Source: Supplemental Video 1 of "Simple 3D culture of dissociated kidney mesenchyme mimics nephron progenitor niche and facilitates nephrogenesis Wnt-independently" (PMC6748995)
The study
The authors dissect kidney mesenchyme from E11.5 NMRI mouse embryos, remove the epithelial ureteric bud, dissociate the mesenchyme enzymatically into single cells and plate them on top of 3D Matrigel. They compare culture media with and without the growth factor FGF2 and with and without the GSK3β inhibitor BIO, which activates WNT signalling.

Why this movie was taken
It is part of the basic description of the culture, following the cells from the start of imaging. The medium is most likely basic medium (DMEM/F12, 10% fetal calf serum, 10 µM of the Src inhibitor PP2) plus 50 ng/ml FGF2, without BIO; a second video shows the BIO-pulsed culture. Both files carry the same caption, so the exact condition is not certain. Single panel, greyscale transmitted light, no fluorescent marker. The printed clock (hh:mm) runs from 00:00 to 23:00 over 47 frames, so about 30 min per frame. No scale bar is visible or stated.

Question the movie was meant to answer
How do dissociated kidney mesenchyme cells behave and arrange themselves on Matrigel during the first day of culture?

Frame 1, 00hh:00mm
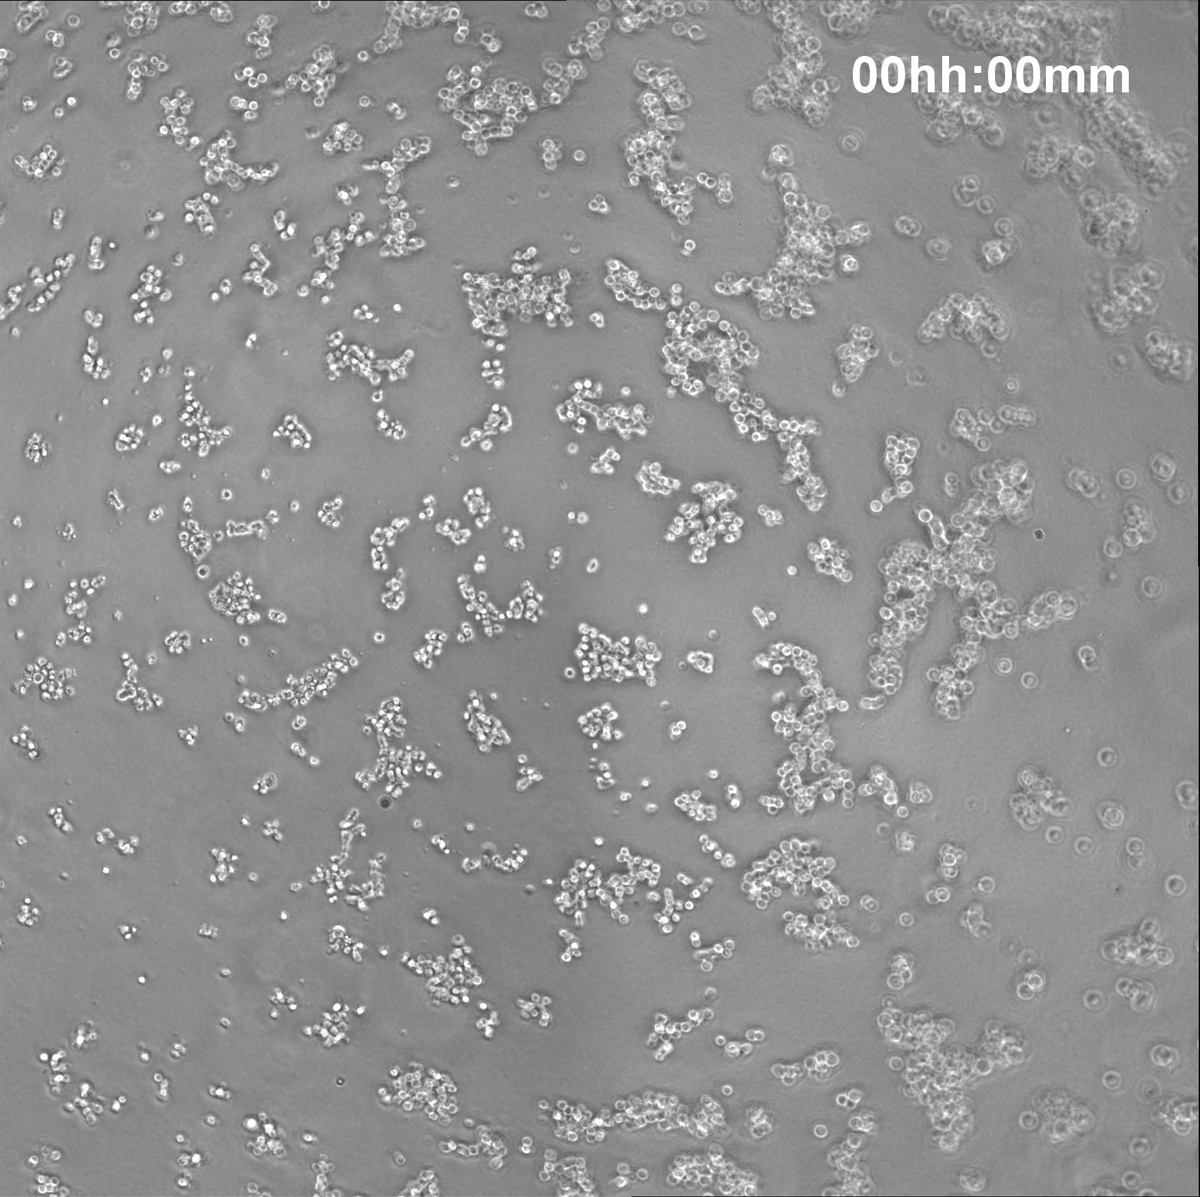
These cells are embryonic kidney mesenchyme, probably a mix of nephron progenitors, stromal precursors and a few endothelial precursors that transmitted light cannot tell apart. In the E11.5 kidney, nephron progenitors condense around the ureteric bud, which supplies survival and inductive signals, including WNT9b. Isolated mesenchyme normally dies by apoptosis without the bud, and in other work FGF2 can keep it alive. WNT/β-catenin activation, which BIO imitates, pushes progenitors toward epithelium and nephron formation. Here the bud is gone and dissociation has broken the tissue's contacts, so the movie asks what the cells can rebuild themselves on a laminin-rich matrix, probably with FGF2 but no inducing pulse.

At the start, the cells are nearly all round and refractile, with no obvious spreading or long protrusions, as expected of cells just freed by enzyme that have yet to rebuild adhesions. They already touch one another in ragged patches, short chains and small groups, with singles between. Individual outlines stay distinct within the patches, so these are loose contacts rather than compacted aggregates. Settling together, early re-adhesion or incomplete dissociation could each explain them; one frame cannot decide. Cells along one side blur because they lie at another depth, probably on an uneven gel surface, so their softer outlines do not indicate a different state.

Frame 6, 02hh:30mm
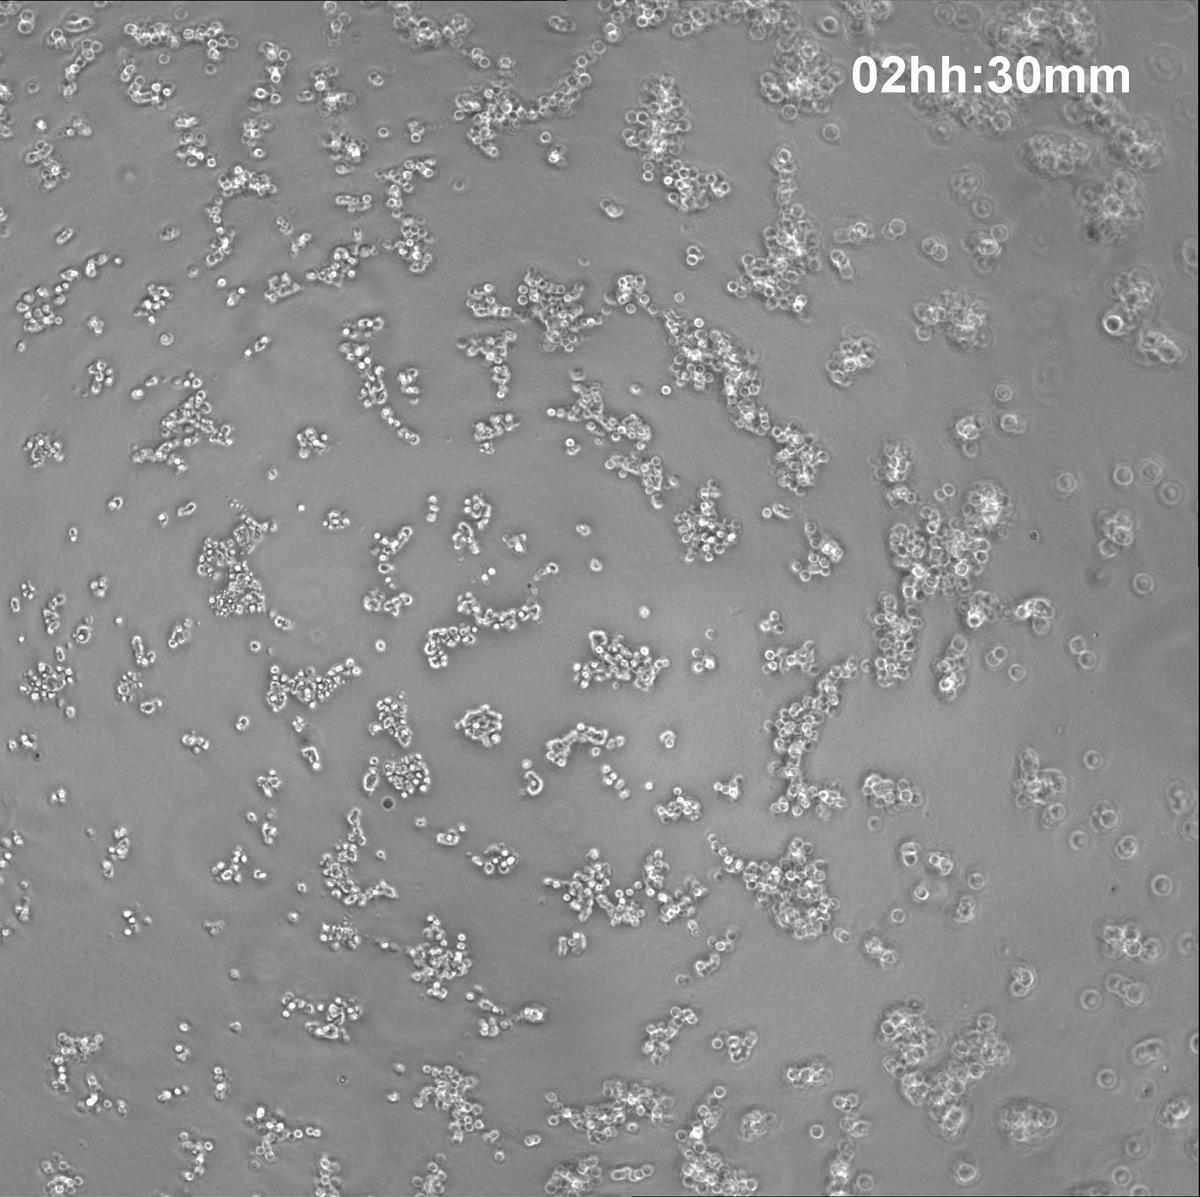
The mesenchyme cells have begun to rebuild contacts and sort themselves into clusters, mostly by rearranging cells that already touched. Neighbouring patches toward the sparser side join into one, and one ragged group gradually rounds into a compact cluster with a smoother edge, as expected if adhesion and cortical tension are pulling cells together. Cadherins and actomyosin are likely drivers; PP2, if present, may favour this by dampening Src-dependent matrix adhesion turnover.

The process is not one-way: an irregular patch separates into two tighter groups, and others stretch into chains. This supports the earlier reading that the first contacts were weak and shows that they can still be remodelled. Nearby groups shift in different directions, so whole-field drift cannot explain it, although active crawling and traction through the soft gel remain hard to distinguish. Most cells stay round and many singles persist, so neither broad spreading on the matrix nor any sign of epithelial organisation is evident yet.

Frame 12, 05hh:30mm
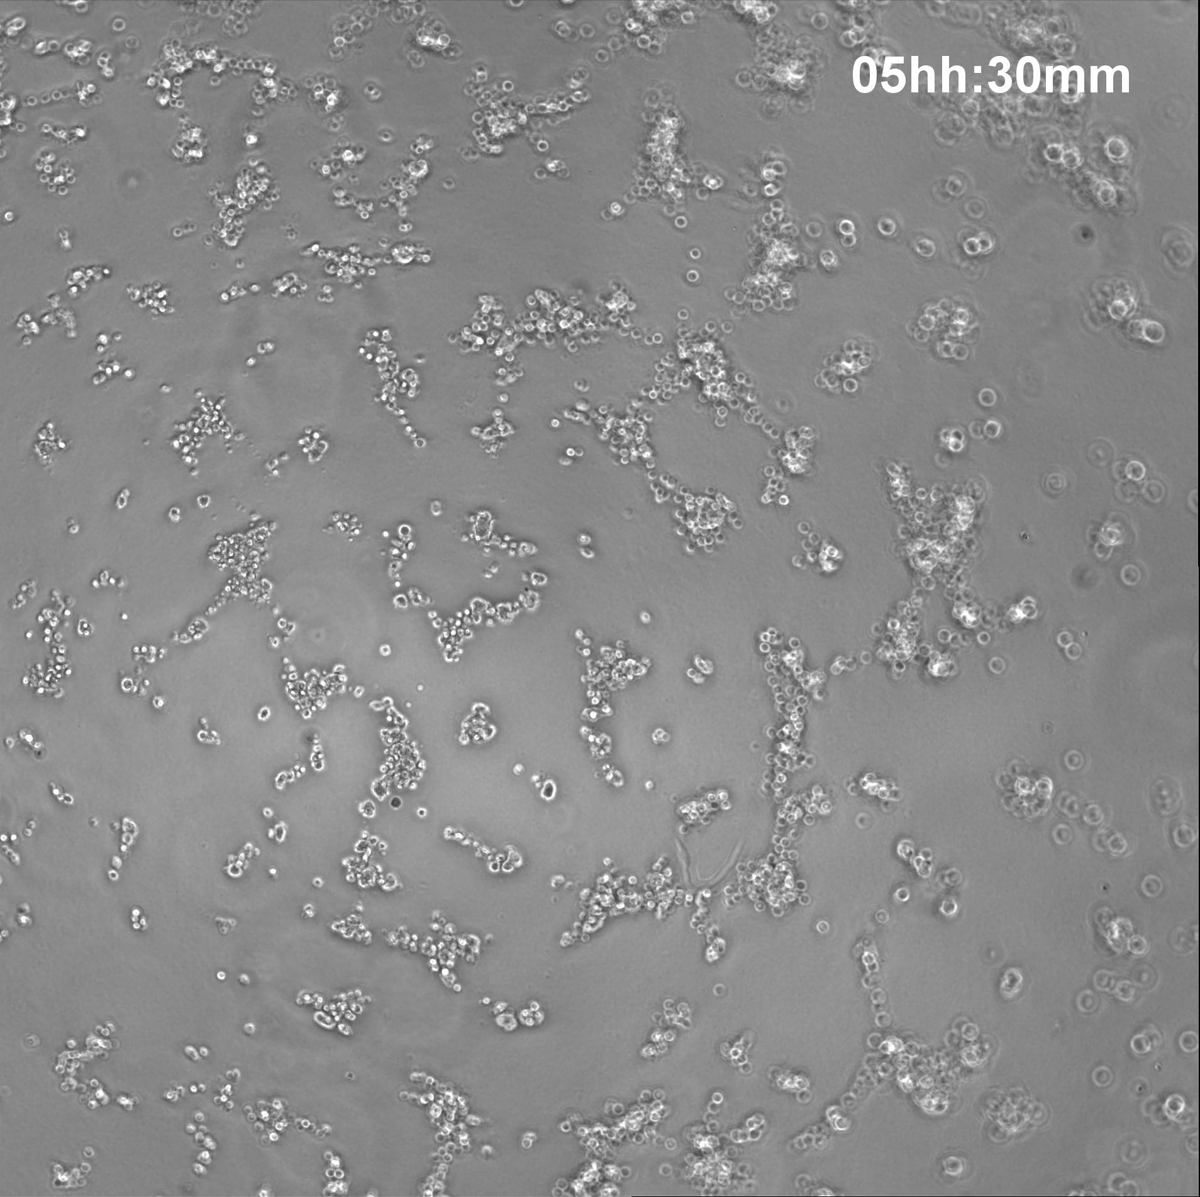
The mesenchyme cells are now linking their small groups into cords and open loops, not only rounding up. An arc-shaped chain swings toward a neighbouring cluster within half an hour and joins it by 03:30, and nearby the two groups that had separated merge again. Another patch becomes joined to a small outlying group by a thin line of cells. Elsewhere a broad band gathers into denser nodes, leaving a sparse bridge between them, so compaction and stretching seem to be two sides of the same pull.

The gel surface appears to move with the cells. Inert particles in cell-free gaps on opposite sides of the field creep inward by up to about one cell diameter, as nearby cells do, and the cell layer narrows by about 2% along one axis in these three hours. Cells gripping and pulling the soft matrix would explain this, although settling of the gel could add to it. In other work, fibroblasts and other contractile cells draw Matrigel into similar networks, and blocking myosin II slows this in a carcinoma line (PMC6834294). A fine curved fibre crossing several gaps reports no such tension, because it drifts between frames without pulling the clusters it crosses. The cords do not by themselves indicate vessels or tubules. Most cells remain round and individually outlined, with no lumen or smooth epithelial border evident.

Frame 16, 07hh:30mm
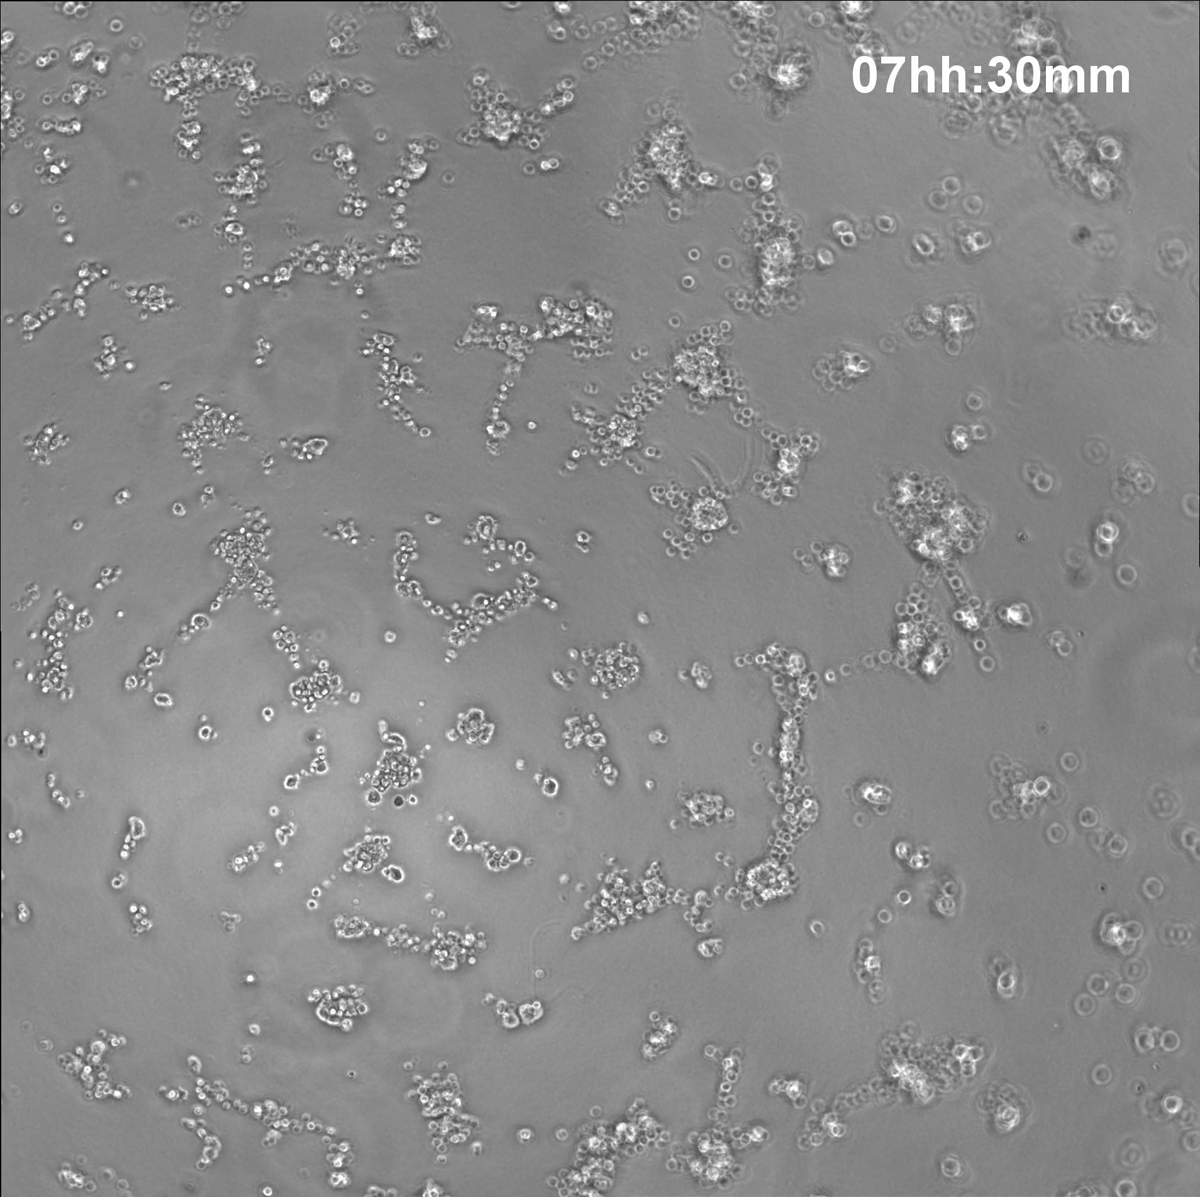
The kidney mesenchyme now compacts mainly within its own cords: contracting cords pull into nodes, and weakly held links give way. One elongated group splits by 06:00, and its larger half rounds up within the next half hour. A neighbouring strand shortens more gradually, and a C-shaped group closes into a compact cluster. Several nodes, including one at the lower edge of the open ring, gain a brighter, smoother rim, consistent with stronger cell-cell adhesion and cortical tension, probably cadherin and actomyosin. That is not yet evidence of epithelial polarity or a lumen.

Linking continues too: two patches become joined by a chain, while a chain elsewhere loses its cluster. Cohesion therefore probably competes with anchorage to the gel or neighbours, and thin bridges fail first.

The inward creep of cells and inert particles across the field slows to less than half its earlier rate. Compaction inside the nodes nevertheless continues, so tension between neighbouring cells probably now does more of the work than gathering of the gel as a whole.

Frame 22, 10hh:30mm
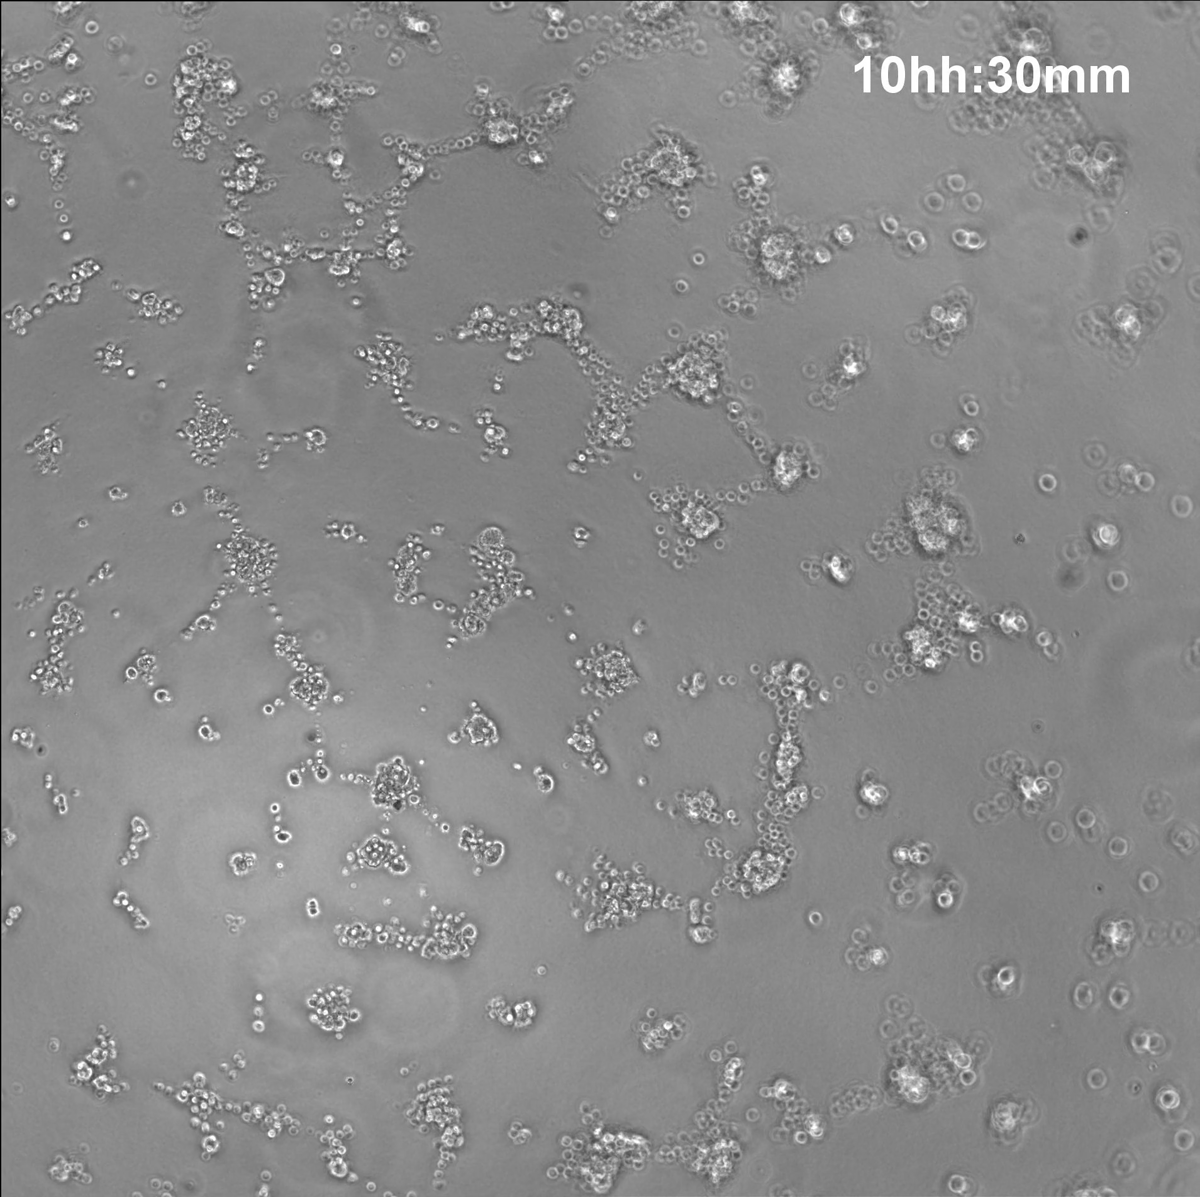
The mesenchyme cells are now doing two things at once: fusing neighbouring nodes into larger aggregates and rewiring the cords between them. To one side of the open ring, a lobed mass loses its internal boundaries over about two hours and rounds into a single aggregate, while its connection to the group below thins. This resembles tissue fusion under effective surface tension, probably generated by cadherin adhesion and cortical actomyosin. A ragged triangular patch likewise rounds up, but keeps chains of cells radiating from it.

The C-shaped arc gathers into two thicker limbs with a sparse link between them, while a T-shaped patch extends a new cord to the ring as its old stem thins. Distant singles mostly stay put, so recruitment seems to depend on contact or short-range pulling. Loose round cells still fringe many compact cores; they may be less adhesive, or simply not yet incorporated. No lumen or continuous epithelial border is evident.

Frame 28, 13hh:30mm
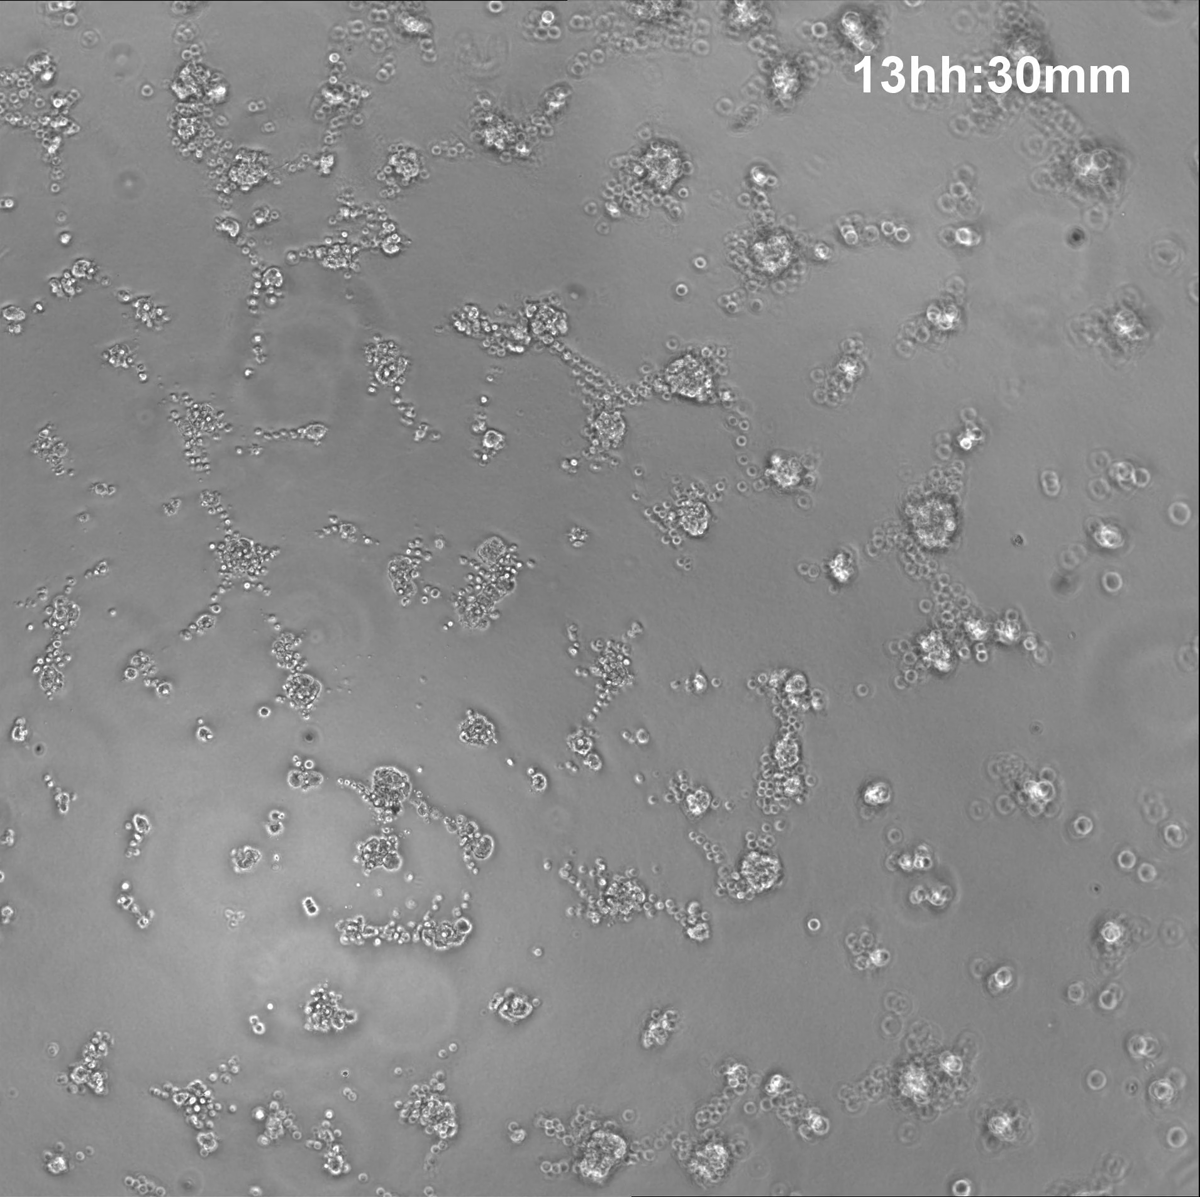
The mesenchyme cells are separating into cohesive aggregates that hold and looser clusters that can still be pulled open, while the network loses links. The open ring breaks as its lower node rounds up and drops its chain to the neighbouring node. The square of cords near the top and a cord at the bottom also split into separate groups. The C-shaped arc's two limbs part, and its thicker limb gathers in.

Compaction is not irreversible: a rosette of visibly separate cells beside the arc opens by 11:00, sending one string of cells toward the arc and a chain to the group below. The string folds back by 11:30. At 12:00 a few elongated cells lie spaced along the gap to the arc without clearly closing it, and by 13:00 they have gone, whereas the lower chain persists. Elongated cells that come and go singly look more like crawling than like a cord under tension, although pulling by neighbours or traction on the gel could still contribute.

By contrast, the node above the small triangular cluster and a ragged mass at the bottom edge round up and gain smoother rims, so cohesion probably exceeds external pull there. Aggregates may differ in cell type or simply in maturity of contacts; no lumen is evident.

